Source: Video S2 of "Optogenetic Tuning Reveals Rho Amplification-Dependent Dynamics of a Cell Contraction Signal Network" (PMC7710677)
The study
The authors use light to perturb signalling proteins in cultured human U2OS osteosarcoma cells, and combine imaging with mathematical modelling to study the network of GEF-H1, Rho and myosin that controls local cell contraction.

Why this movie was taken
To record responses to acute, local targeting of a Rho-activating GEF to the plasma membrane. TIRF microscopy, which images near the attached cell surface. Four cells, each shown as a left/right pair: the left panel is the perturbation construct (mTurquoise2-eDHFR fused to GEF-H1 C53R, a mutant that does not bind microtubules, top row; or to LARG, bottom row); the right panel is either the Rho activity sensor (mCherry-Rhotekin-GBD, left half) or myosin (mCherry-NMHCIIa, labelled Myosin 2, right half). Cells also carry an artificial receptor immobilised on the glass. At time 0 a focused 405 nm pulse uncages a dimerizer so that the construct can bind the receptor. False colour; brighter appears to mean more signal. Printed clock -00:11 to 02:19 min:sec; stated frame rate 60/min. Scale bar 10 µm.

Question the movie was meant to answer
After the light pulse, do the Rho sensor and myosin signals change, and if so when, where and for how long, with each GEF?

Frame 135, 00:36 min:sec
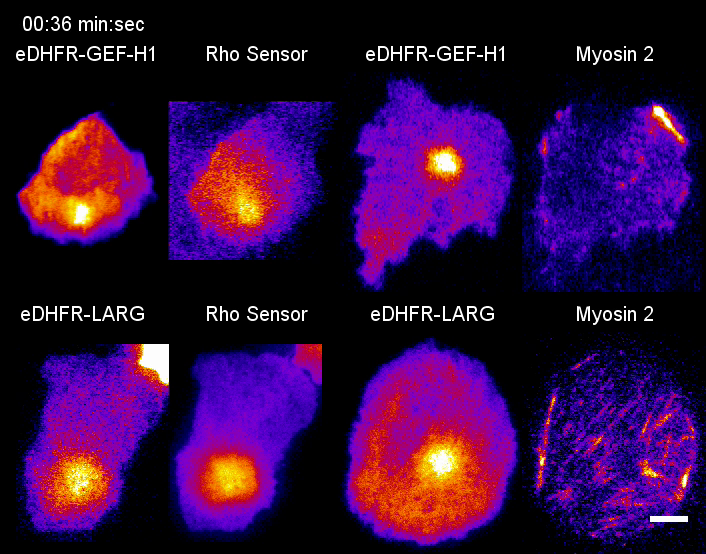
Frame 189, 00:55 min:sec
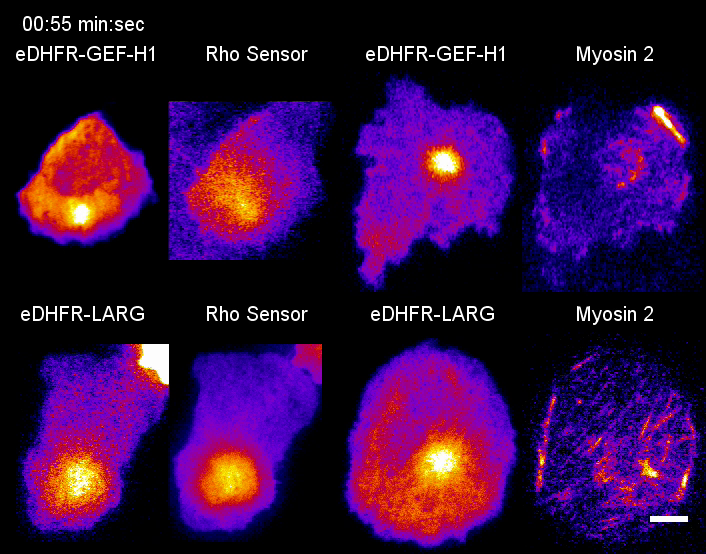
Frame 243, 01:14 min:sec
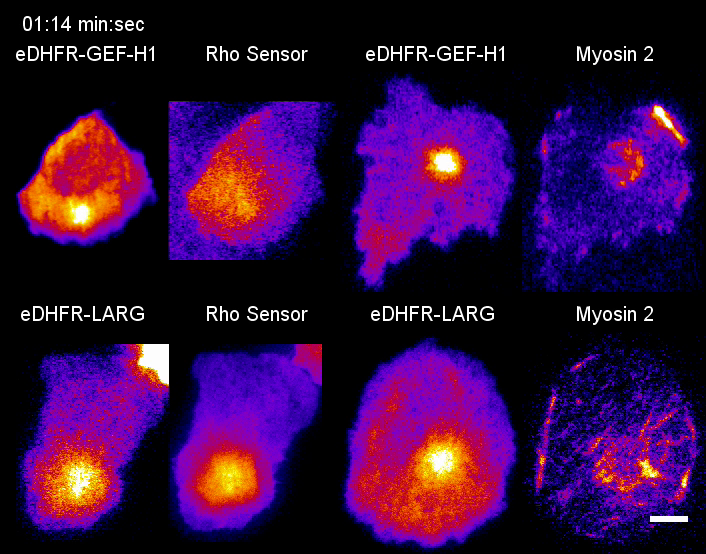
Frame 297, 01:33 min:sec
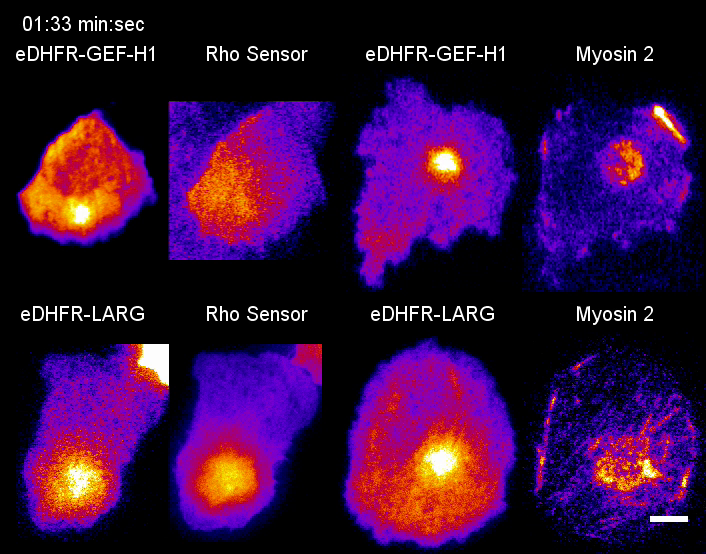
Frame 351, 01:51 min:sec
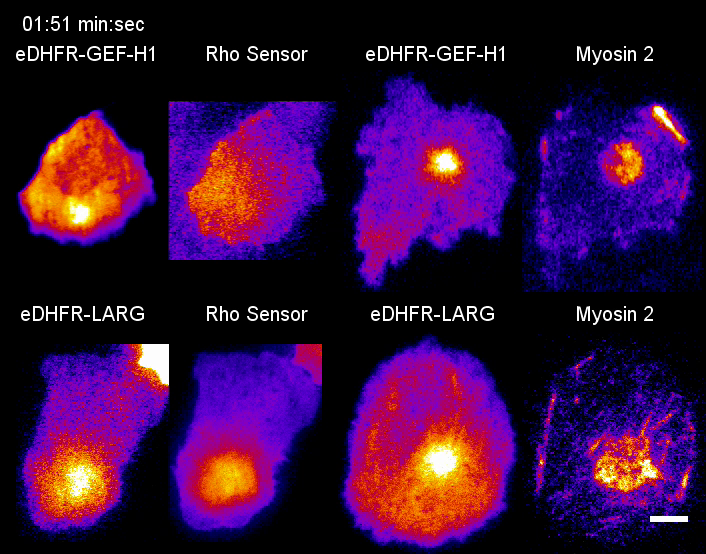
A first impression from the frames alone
Rho activity over GEF-H1 collapses while the activator stays tethered, but persists over LARG. Frames show the sensor patch over GEF-H1 holding to about 32 s, fading through about 55 s and becoming indistinct by about 1:33, while the GEF-H1 patch remains strong. The LARG zone remains to the end with slow fading. Loss of activator therefore cannot explain the GEF-H1 decline. Inference: local inhibition acts on tethered GEF-H1 itself, or acts on Rho but is overcome by a stronger LARG input. Myosin-linked inhibition is a candidate known from this field, but a difference in Rho output dose between cells is equally open.

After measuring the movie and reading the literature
Rho signal fades while its activator stays
After light pins a Rho activator to one spot of a cell, the Rho signal there peaks and then fades although most of the activator remains, as the source paper already plots; the apparent contrast between the two activators comes from one example cell of each.

A cell contracts locally when an activator called a GEF switches on Rho, and Rho then calls in myosin. Here a light pulse pins one of two GEFs to a spot on the membrane. Does Rho stay on while its activator is held there?

The decisive tests of cause cannot be made from these movies: Rho and myosin were filmed in different cells, the doses of the two GEFs were not matched, and neither an inert reference nor a myosin or ROCK block was found with this pulse. What follows is therefore firm about the fading and weak about its cause.

In the one GEF-H1 cell with a Rho sensor, contrast over the target rises to 84 display units by 20 s and falls to 49 at 50 s, 9 at 95 s and 3 at 138 s. By 135 s the spot cannot be told from 46 other sites in the cell. In a ring where the GEF-H1 signal is hardly saturated, GEF-H1 stays level from 30 to 60 s while Rho halves; at the end 84% of GEF-H1 but almost no Rho contrast remains. So the activator does decline a little, but far too little and too late. Bleaching is excluded by rising sensor signal elsewhere. A background drift exaggerates the disappearance, though the raw core still drops from 195 to 117.

In the one LARG cell, Rho also fades, later and less: 73% of its 20 s contrast remains. One cell per GEF cannot show that the GEFs differ.

The source paper largely answers the question. It states that Rho peaks and then decays, as expected from fast positive and slow negative feedback, and that LARG behaves similarly. Figure 2D plots retained GEF-H1 with falling Rho in at least 20 cells, and Figure S3D plots LARG in at least 23. Mean Rho ends near 66% and 76% by eye, with wide overlapping bands. The movie pairs a strongly adapting GEF-H1 cell with a LARG cell near its group's mean.

Delayed feedback remains the best explanation. Myosin builds over the target as Rho fades, but it builds over LARG too. The authors' model has myosin disable the GEF; faster switch-off of Rho would look the same here. Two directly relevant papers could not be opened, and one may hold the missing myosin test.

The fading is real and was correctly seen, but it is already plotted by the authors. Only the near-total loss in one cell goes beyond their averages, and it does not establish a GEF-specific effect.

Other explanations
1. The two GEFs really differ in sensitivity to feedback (about 15%). For: 3% versus 73% of the 20 s core contrast remains, in 1 cell each; population end points by eye about 66% versus 76%. Against: broad overlapping bands, unmatched dose and patch size (the LARG patch is wider); authors call the LARG response similar. Needed test, matched dose: not available.

2. Faster Rho inactivation, for example a recruited GAP, rather than GEF inhibition (about 25% as the main step). For: the movie cannot separate them; RGA-3/4 chases Rho waves in frog and starfish (abstract only). Against: authors dismiss Myo9b on low expression, an argument and not a test.

3. Spread of Rho or sensor out of the patch (under 15% as the main cause). For: rings 5-10 um out peak at 44-51 s, the core at 26-30 s. Against: they reach only 17-26 units against 126 in the core, and later fall relative to the far cell. Sensor depletion is unlikely in the GEF-H1 cell, where far signal rises.

4. Focus or background change (under 5% as the main cause). For: off-cell and far signal rise. Against: raw core drops by 78 units; 84% of GEF-H1 ring contrast remains in the same cell. No inert reference is shown for this cell.

5. Loss of activator (under 5%). For: GEF-H1 ring contrast does fall by 16%. Against: it is flat from 30 to 60 s, when Rho in the ring halves.

6. PH-domain masking of active Rho, reported for PRG at high level (PMC12113259; under 10%). Against: that effect begins with an immediate decrease; here Rho rises first.

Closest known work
Nearest, opened: PMC7710677 (source paper), same experiment, same cells, same decline with retained activator, n >= 20 and n >= 23. What is left as new: only the extent of loss in one GEF-H1 cell, near the lower side of a wide plotted band.

PMC13646499 (opened): same laboratory and acute GEF-H1 C53R targeting, reading out ROCK1; restates that maximal myosin recruitment follows Rho by about 40 s.

PMC12113259 (opened): optogenetic PRG, LARG and GEF-H1 DH-PH in other cells; response depends on basal GEF level. Not the adaptation seen here.

PMC5477492 (opened): local LARG DH recruitment in fibroblasts; reads actin, myosin and traction, no GEF comparison.

PMC5716289 (Graessl 2017; tried in a check, not in the open collection, not read): cited by the source for LARG- and GEF-H1-driven pulses and loss of pulses on interfering with GEF-H1 or myosin.

PMC13525609 (Gierse 2026; tried in a check, not in the open collection, not read): title names myosin II as negative feedback mediator. It may contain the missing myosin test.

PMC11966648 (abstract only): mathematics of the same network.

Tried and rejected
GEF loss hidden by saturation: rejected with a background-corrected, nearly unsaturated ring; it did reveal a 16% GEF-H1 decline and overturned my earlier 'keeps rising'. Bleaching: rejected because the far cell rises. Repeated frames: none in the GEF-H1 sensor panel. Background drift alone: rejected because the raw core falls. Outgoing Rho wave: weak delayed rings, but they peak nearly together at 5-10 um and cell-wide drift is of similar size, so not claimed. LARG exemption: rejected as a general claim on Figure S3D. Video S1: sensor and untethered active Rho fall together (0.41 and 0.34 of peak at 140 s), so that decline follows its input, unlike the GEF-H1 cell.

